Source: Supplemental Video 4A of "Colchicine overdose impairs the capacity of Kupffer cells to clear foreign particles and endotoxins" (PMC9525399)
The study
The authors use two-photon intravital imaging of intact livers in anaesthetised mice to examine how colchicine, a drug that disrupts microtubules, affects Kupffer cells, the resident macrophages of the liver, and their handling of foreign particles and bacterial lipopolysaccharide (LPS).

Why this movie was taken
It is the control mouse, without colchicine, for the LPS experiment. Red is a fluorescent anti-F4/80 antibody injected intravenously to mark Kupffer cells. Green is LPS-Alexa Fluor 488, given through a tail vein catheter during recording. About 15 min before the end, a second green dye, the bile acid analogue CLF, is injected to show where the bile canaliculi are, so late green signal is not only LPS. The source of the blue and cyan signal is not stated for this movie. Single panel; the printed clock runs from 0.0 to 141.0 min. Scale bar 50 µm.

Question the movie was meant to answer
Where does injected LPS go in the liver of a control mouse, and over what time?

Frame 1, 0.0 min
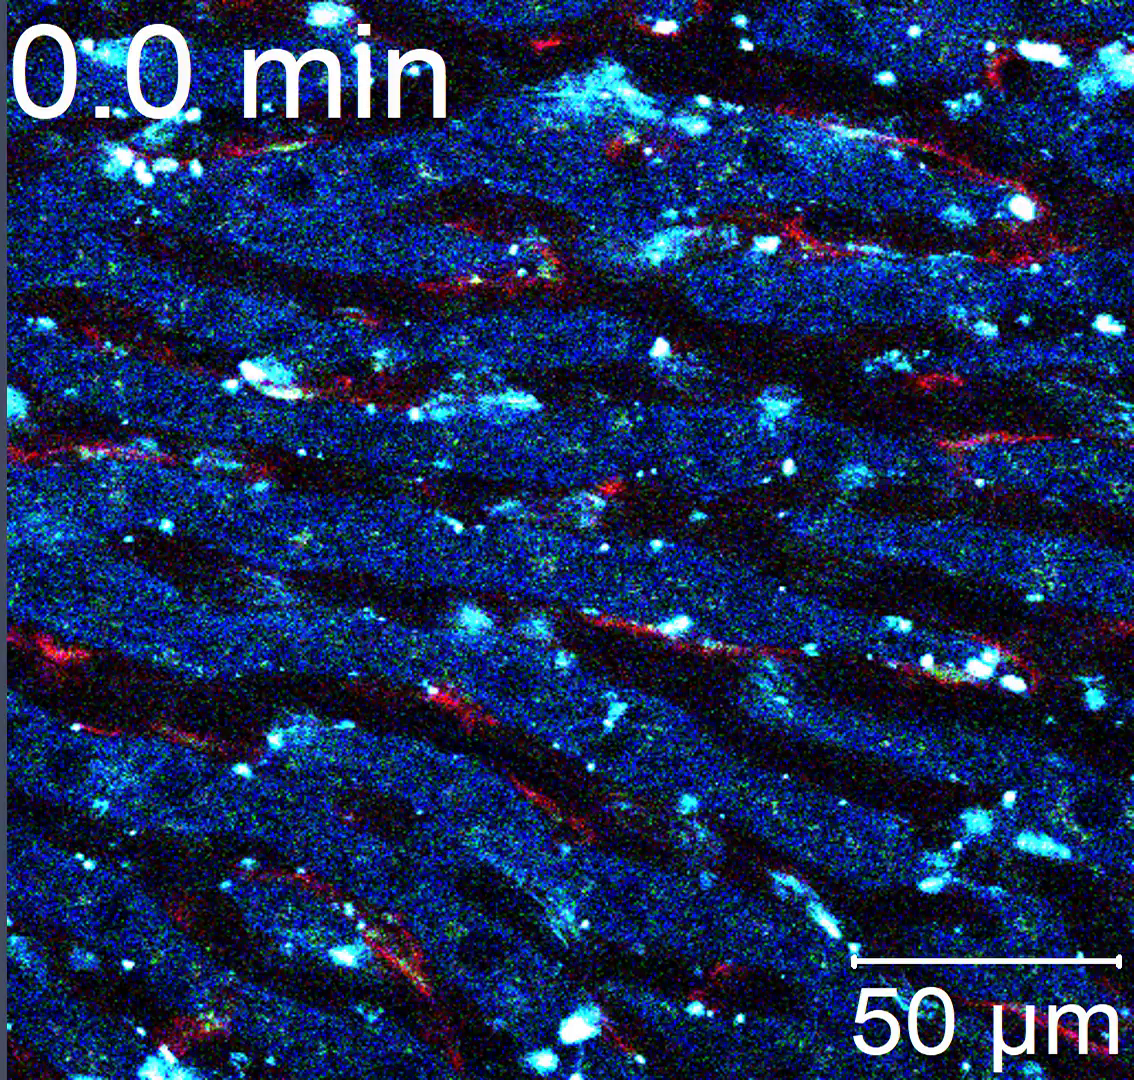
The liver here is working as a blood filter: plates of hepatocytes alternate with sinusoids, capillaries whose fenestrated endothelium lets plasma reach the hepatocyte surface. Kupffer cells sit in these vessels and, in other studies, take up circulating particles and bacterial products through scavenger and other receptors. Hepatocytes and sinusoidal endothelium can also take up LPS, and hepatocytes can export some cargo into bile through the canaliculi between them. The experiment asks how labelled LPS is divided among these routes when microtubules are intact.

At this moment the system appears to be at baseline. The sinusoids run as dark, roughly parallel channels with no LPS signal filling the plasma, so the dose has probably not yet arrived. Anti-F4/80 outlines Kupffer cells as thin, stretched or branched profiles along the sinusoid walls, placed to sample passing blood. The hepatocyte plates glow diffusely, probably from NAD(P)H autofluorescence. The compact bright deposits in and beside the plates could be stellate-cell vitamin A droplets or lipofuscin-like granules, though this movie does not identify them. Some deposits touch F4/80-positive cells, and faint LPS-channel speckle is already present; neither should be counted as LPS uptake. No canalicular network is distinguishable yet.

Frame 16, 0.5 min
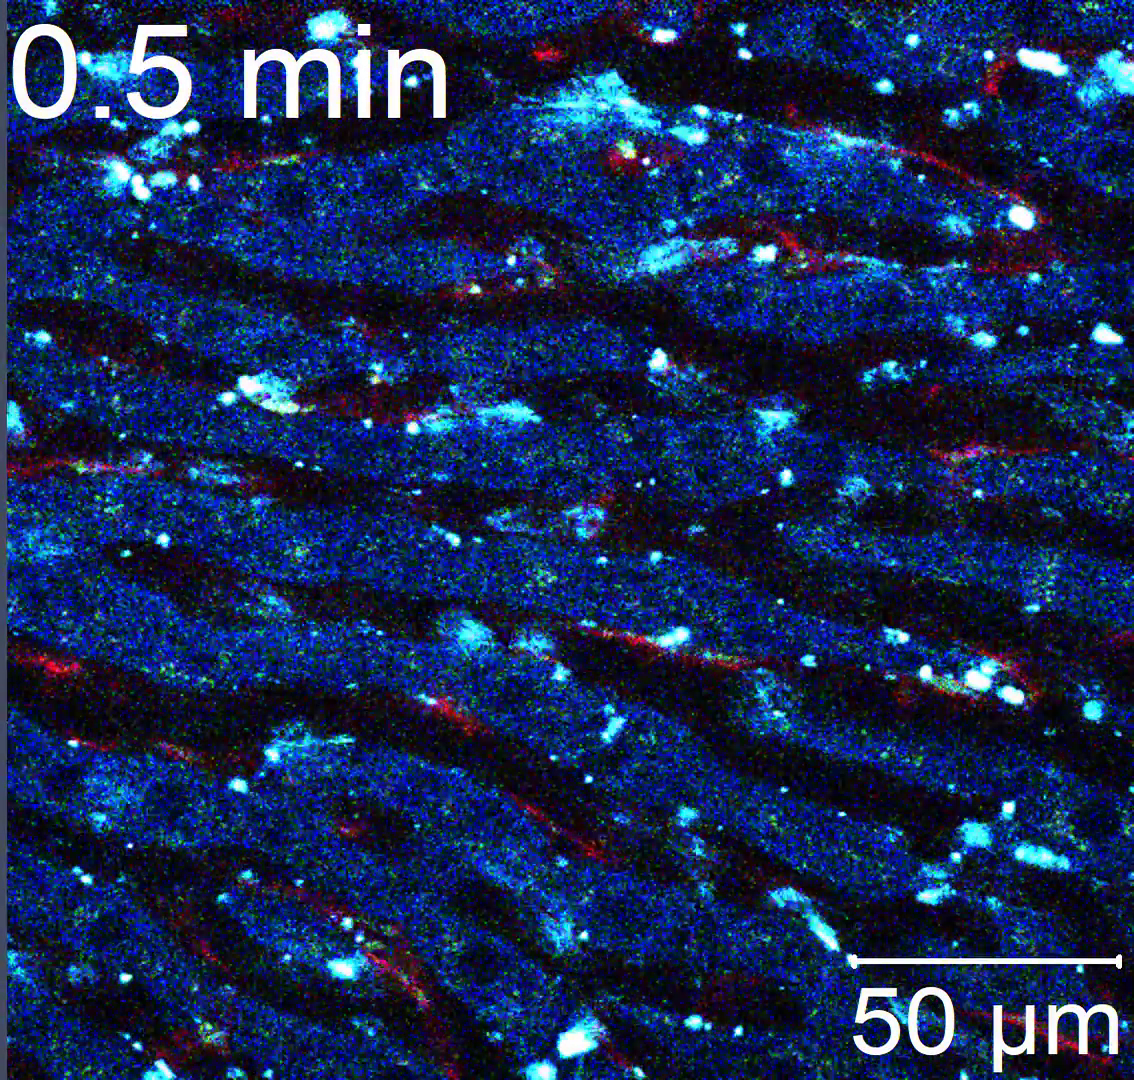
The liver is still at baseline half a minute in. The sinusoids remain dark, with no LPS signal filling the plasma, and neither the Kupffer cells nor the hepatocytes gain label, so the dose has probably not reached this part of the lobule. An intravenous bolus would be expected to brighten the vessels before or along with any uptake.

The Kupffer cells stay at their posts along the sinusoid walls. Some of their F4/80-positive profiles look thinner or fainter, but the whole tissue shifts slightly at the same time, probably with breathing, so this reflects a new optical section rather than cells retracting or losing the marker. The hepatocyte plates keep their diffuse glow, with darker round areas that are probably nuclei; that pattern fits cytoplasmic and mitochondrial NAD(P)H. The bright deposits also persist, including those touching Kupffer cells, which supports treating them as material present before LPS.

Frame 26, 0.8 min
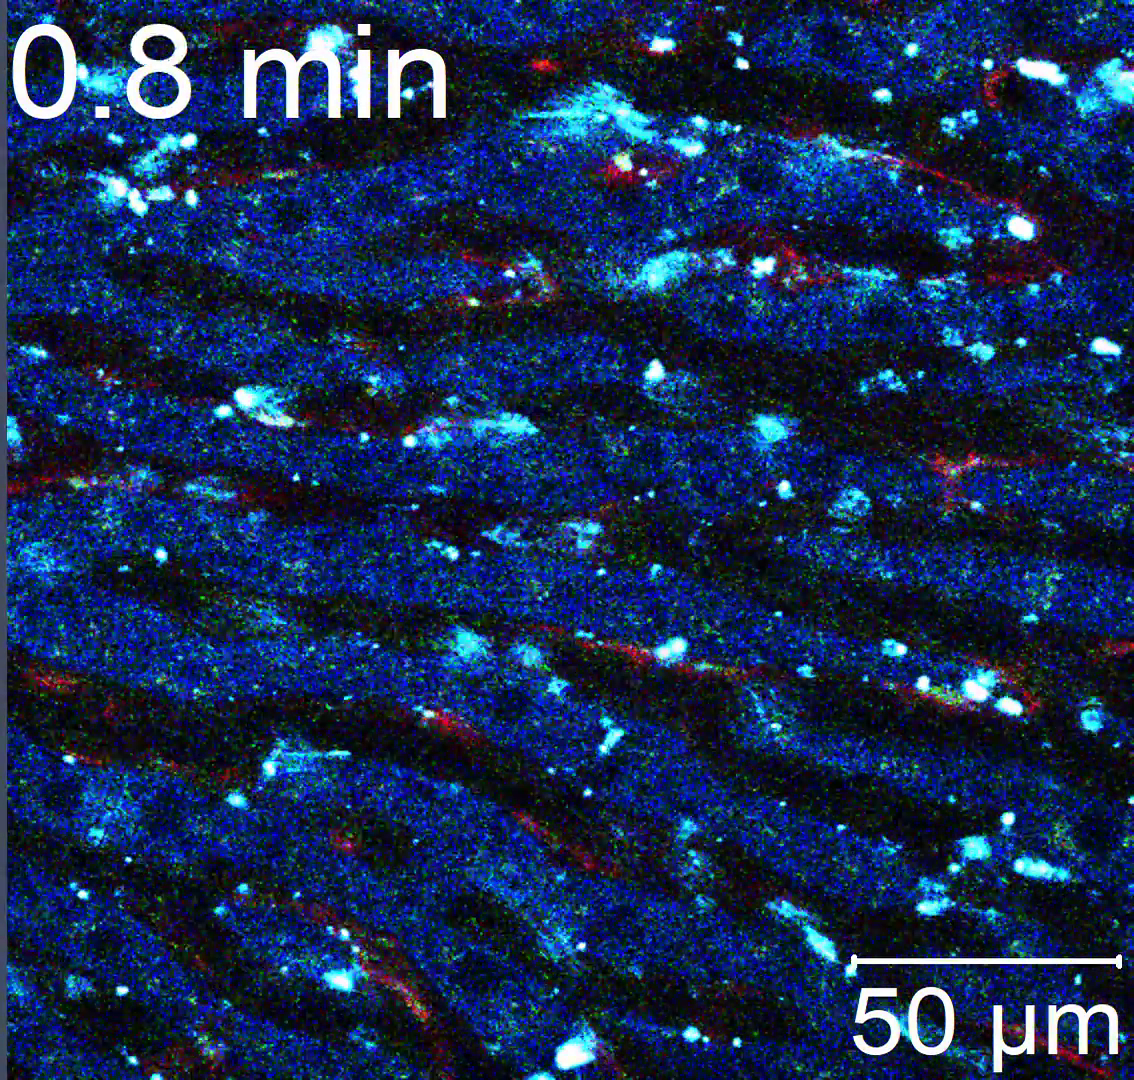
The first labelled LPS is now reaching this part of the lobule in the plasma. Sinusoid lumens that were almost empty in the LPS channel begin to gain a fine, faint speckle at about 0.6 min, and averaged over the lumens the signal then climbs in nearly every frame, to almost half above its baseline by 0.8 min. Its spread along many channels fits tracer carried by flow, where particles or aggregates pass too quickly to be followed and dissolved LPS is still dilute. In single frames it is close to detector noise, but the steady climb makes arrival the best explanation.

Uptake is not yet evident. The Kupffer cells show no new LPS-bright spots, the deposits touching them were there before, and their F4/80-positive sites gain little more than the lumens beside them. Binding to their surface receptors could already have begun below detection. One Kupffer cell now shows a clearer branched outline across a sinusoid, more likely because the optical section shifted than because it extended processes within seconds. The hepatocytes likewise show no clear gain in LPS signal.

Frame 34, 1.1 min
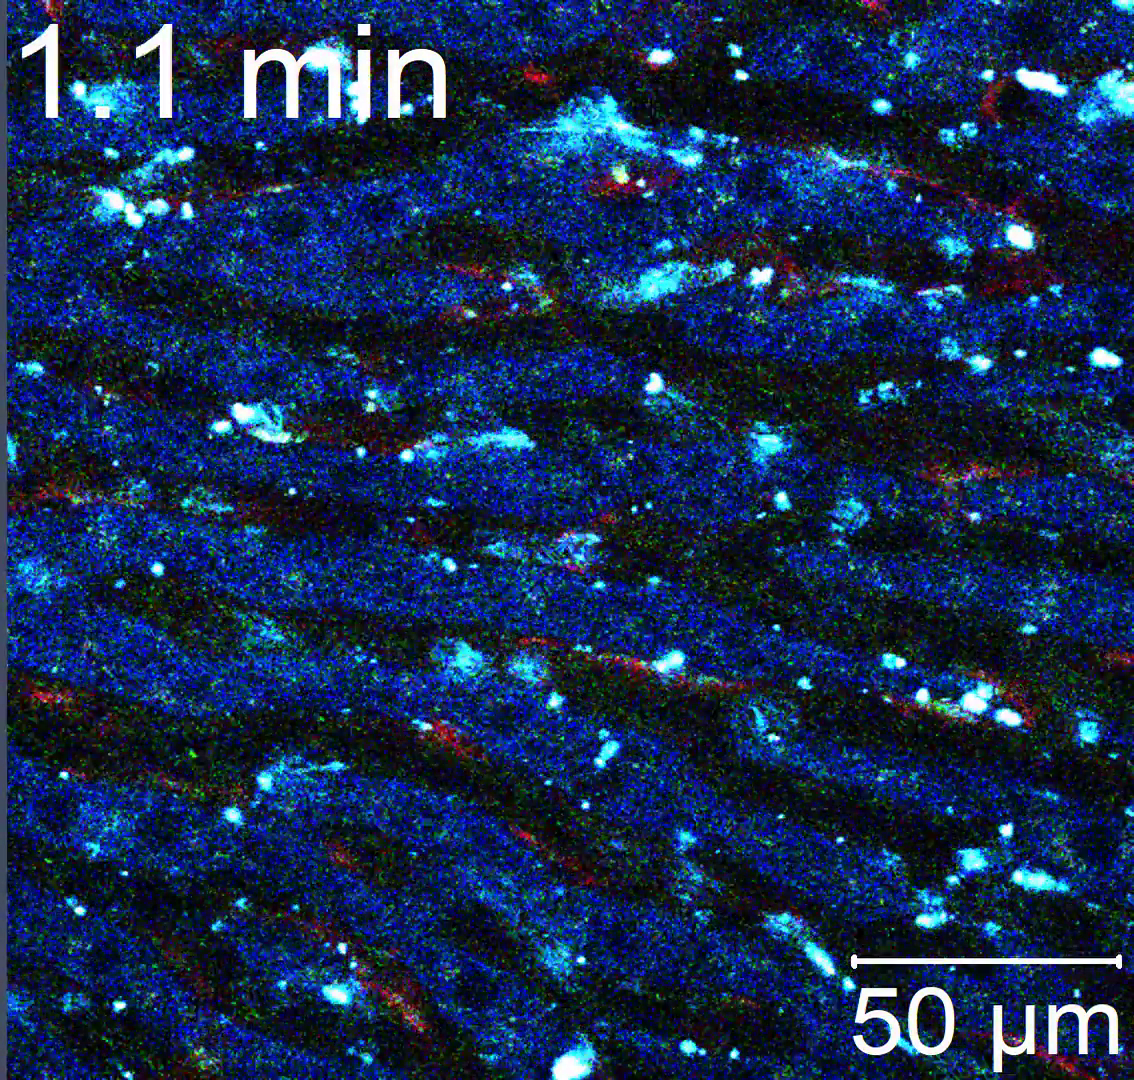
Labelled LPS is now circulating through the sinusoids. The speckle that first appeared near 0.6 min has persisted and become denser, and the average lumen signal is nearly double its baseline by 1.1 min. The rise is gradual, without a bright plasma front, so the dose is probably entering slowly or is still dilute when it gets here. A few brighter short streaks appear in the lumens in single frames and are gone in the next. They are probably LPS aggregates, or LPS on blood cells, carried past by flow rather than caught on the wall.

Filling is uneven: some segments with a hazy F4/80 signal stay dark, perhaps because a Kupffer cell body occupies the lumen there and displaces plasma.

Capture may just be starting. No single Kupffer cell has a lasting LPS spot, and the pale spots touching them are the old deposits. Averaged over all F4/80-positive sites, however, LPS signal has begun to outpace the lumens beside them, which would fit the first binding to Kupffer cell surfaces. Hepatocytes show no clear gain, so most of the visible LPS is still in plasma.

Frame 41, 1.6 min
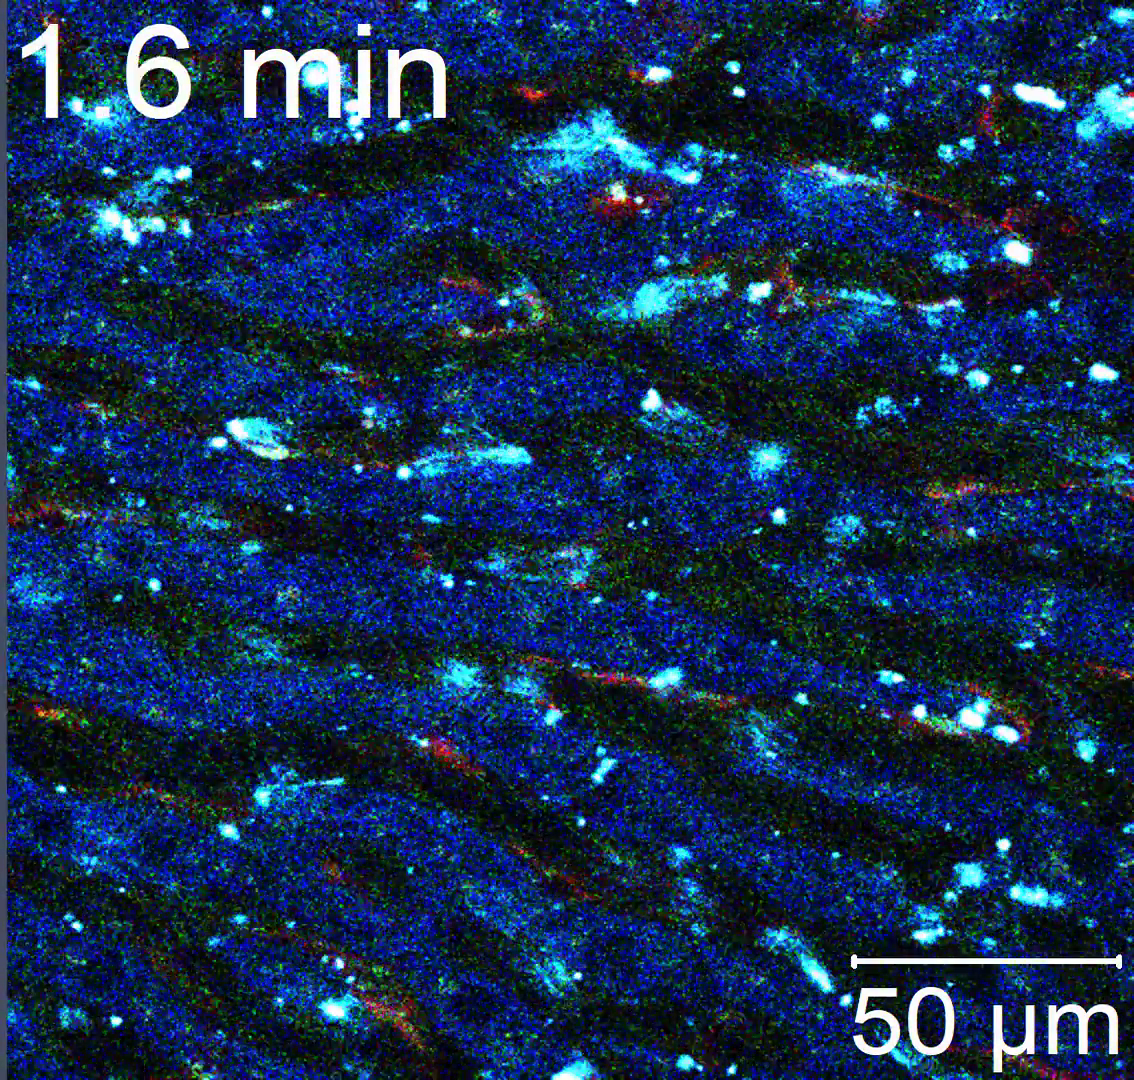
Labelled LPS keeps building up in the circulating plasma. The fine speckle is modestly denser by 1.6 min and more evenly spread along the sinusoids, while the hepatocyte plates show no matching gain. Apart from the Kupffer cells, LPS therefore still appears largely confined to the blood. The slow rise fits continuing delivery and recirculation, with input exceeding clearance for now.

A mid-field sinusoid segment that had looked dark with hazy F4/80 now carries LPS speckle, so a Kupffer cell body blocking plasma there is less likely than I suggested; uneven arrival or a different optical section explains it better.

Kupffer cells are probably capturing LPS already. A few profiles along the walls look mixed, with LPS-channel signal over F4/80. Plasma beside such thin cells could look the same in one cell, and the tissue has shifted by a few micrometres, but averaged over the field the excess at F4/80-positive sites above the adjacent lumen is now more than double its baseline. Signal that stays on these cells as the lumens stop brightening would confirm capture.

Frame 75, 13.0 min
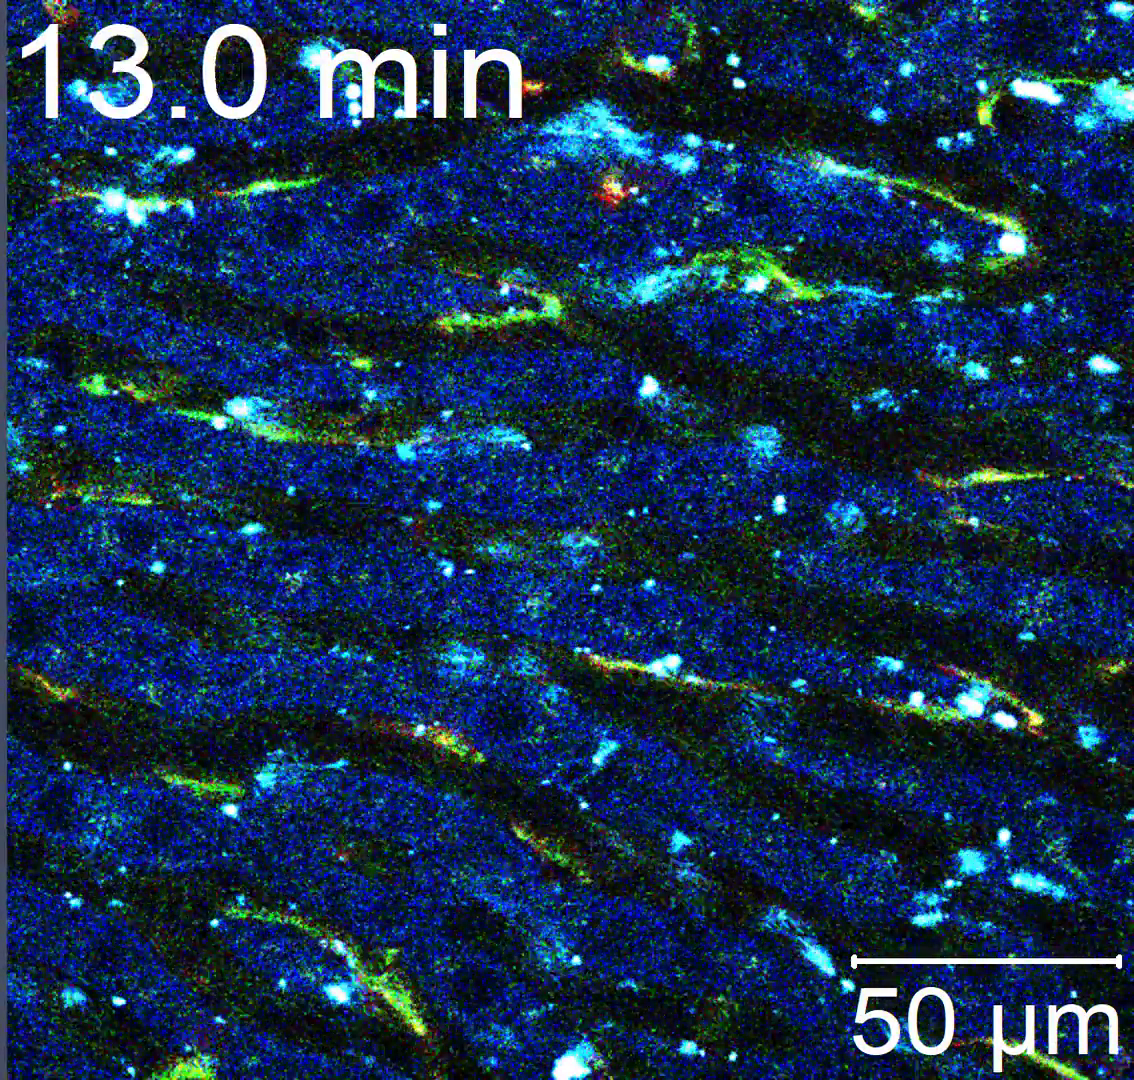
Kupffer cells are now clearly capturing LPS from the blood, which confirms the early excess seen by 1.6 min. LPS signal is visible along several F4/80-positive profiles by about 3 min, reaches about half of its eventual rise near 4 min, and is still building slowly at 13 min, when it outshines the F4/80 on many cells. Plasma beside thin cells cannot explain this, because the label stays on the same cells while the lumens peak at about 4-6 min and then lose roughly a fifth of their gain. Uptake by these cells probably contributes to that fall, though other organs also clear the blood.

The label follows elongated cell bodies and processes along the sinusoid walls. Scavenger receptors and CD14 are likely routes, but surface binding and internalised LPS cannot be separated here. A few thin segments have little visible F4/80, so endothelial uptake remains possible.

Uptake is uneven: some cells keep a mixed signal, and one compact F4/80-positive spot by a hepatocyte plate gains little, perhaps because it is less exposed to flow. Hepatocytes show no clear gain, and no canalicular pattern has appeared.

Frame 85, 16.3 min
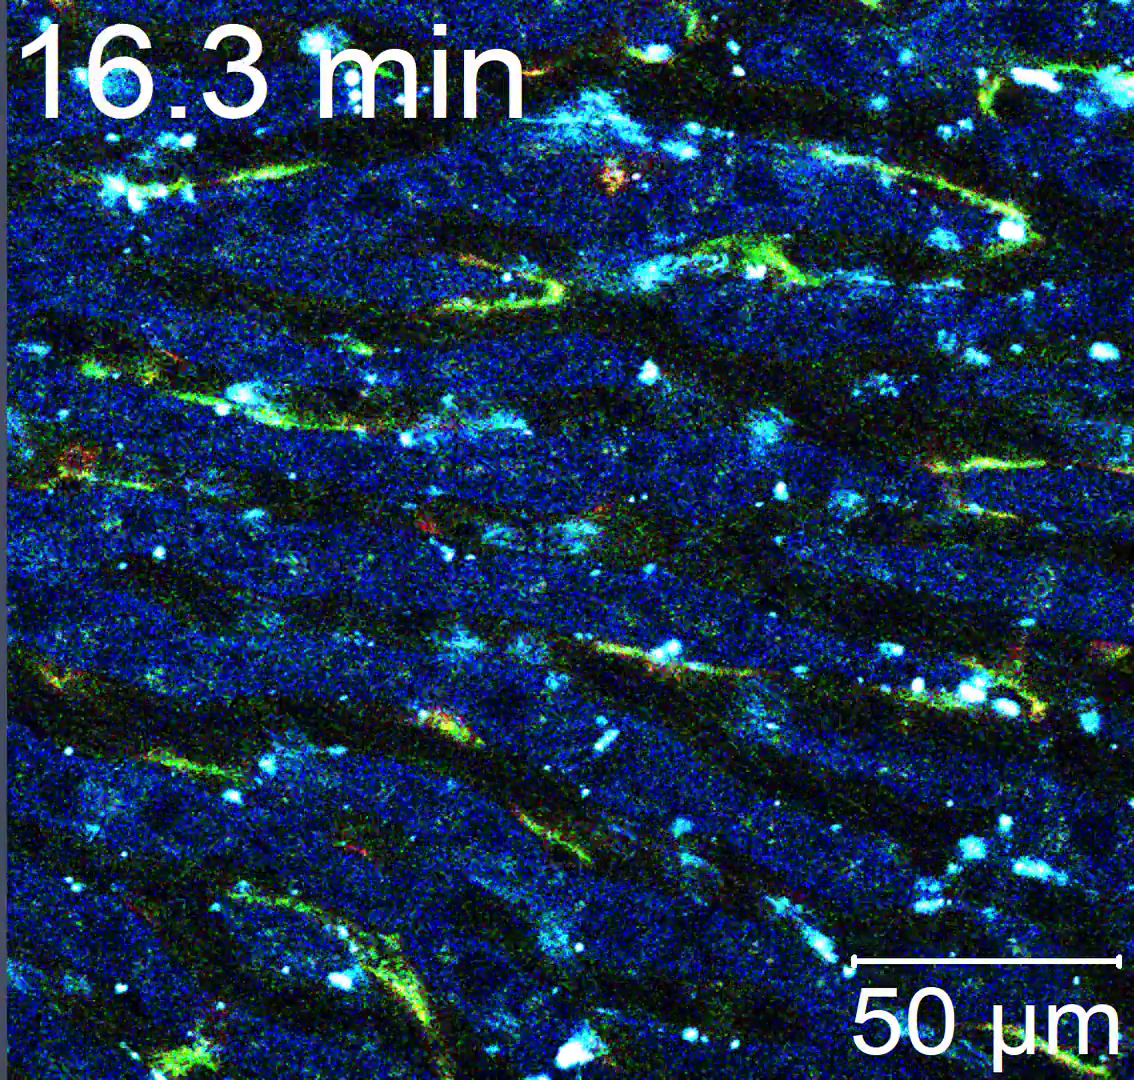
Kupffer cells are holding the LPS they captured, and accumulation has slowed compared with the 3.6-13 min rise. The same elongated profiles along the sinusoid walls stay LPS-bright without a clear further gain, while the lumens keep only faint speckle. Retention with little growth would fit falling plasma supply or receptors near saturation, with the label held on the surface or moved into endosomes; these frames cannot separate those options.

A few small F4/80-rich patches with little LPS emerge along the sinusoids, one of them strengthening gradually from about 14.6 min. Because the tissue also shifts by a few micrometres and other profiles sharpen or fade, these are probably Kupffer cell parts entering the optical section, although slow process extension is possible for that one. Their low LPS supports uneven capture between cells or between regions of one cell.

Hepatocytes still show no clear LPS gain, and no canalicular network has appeared, so transfer to bile is not detectable yet.

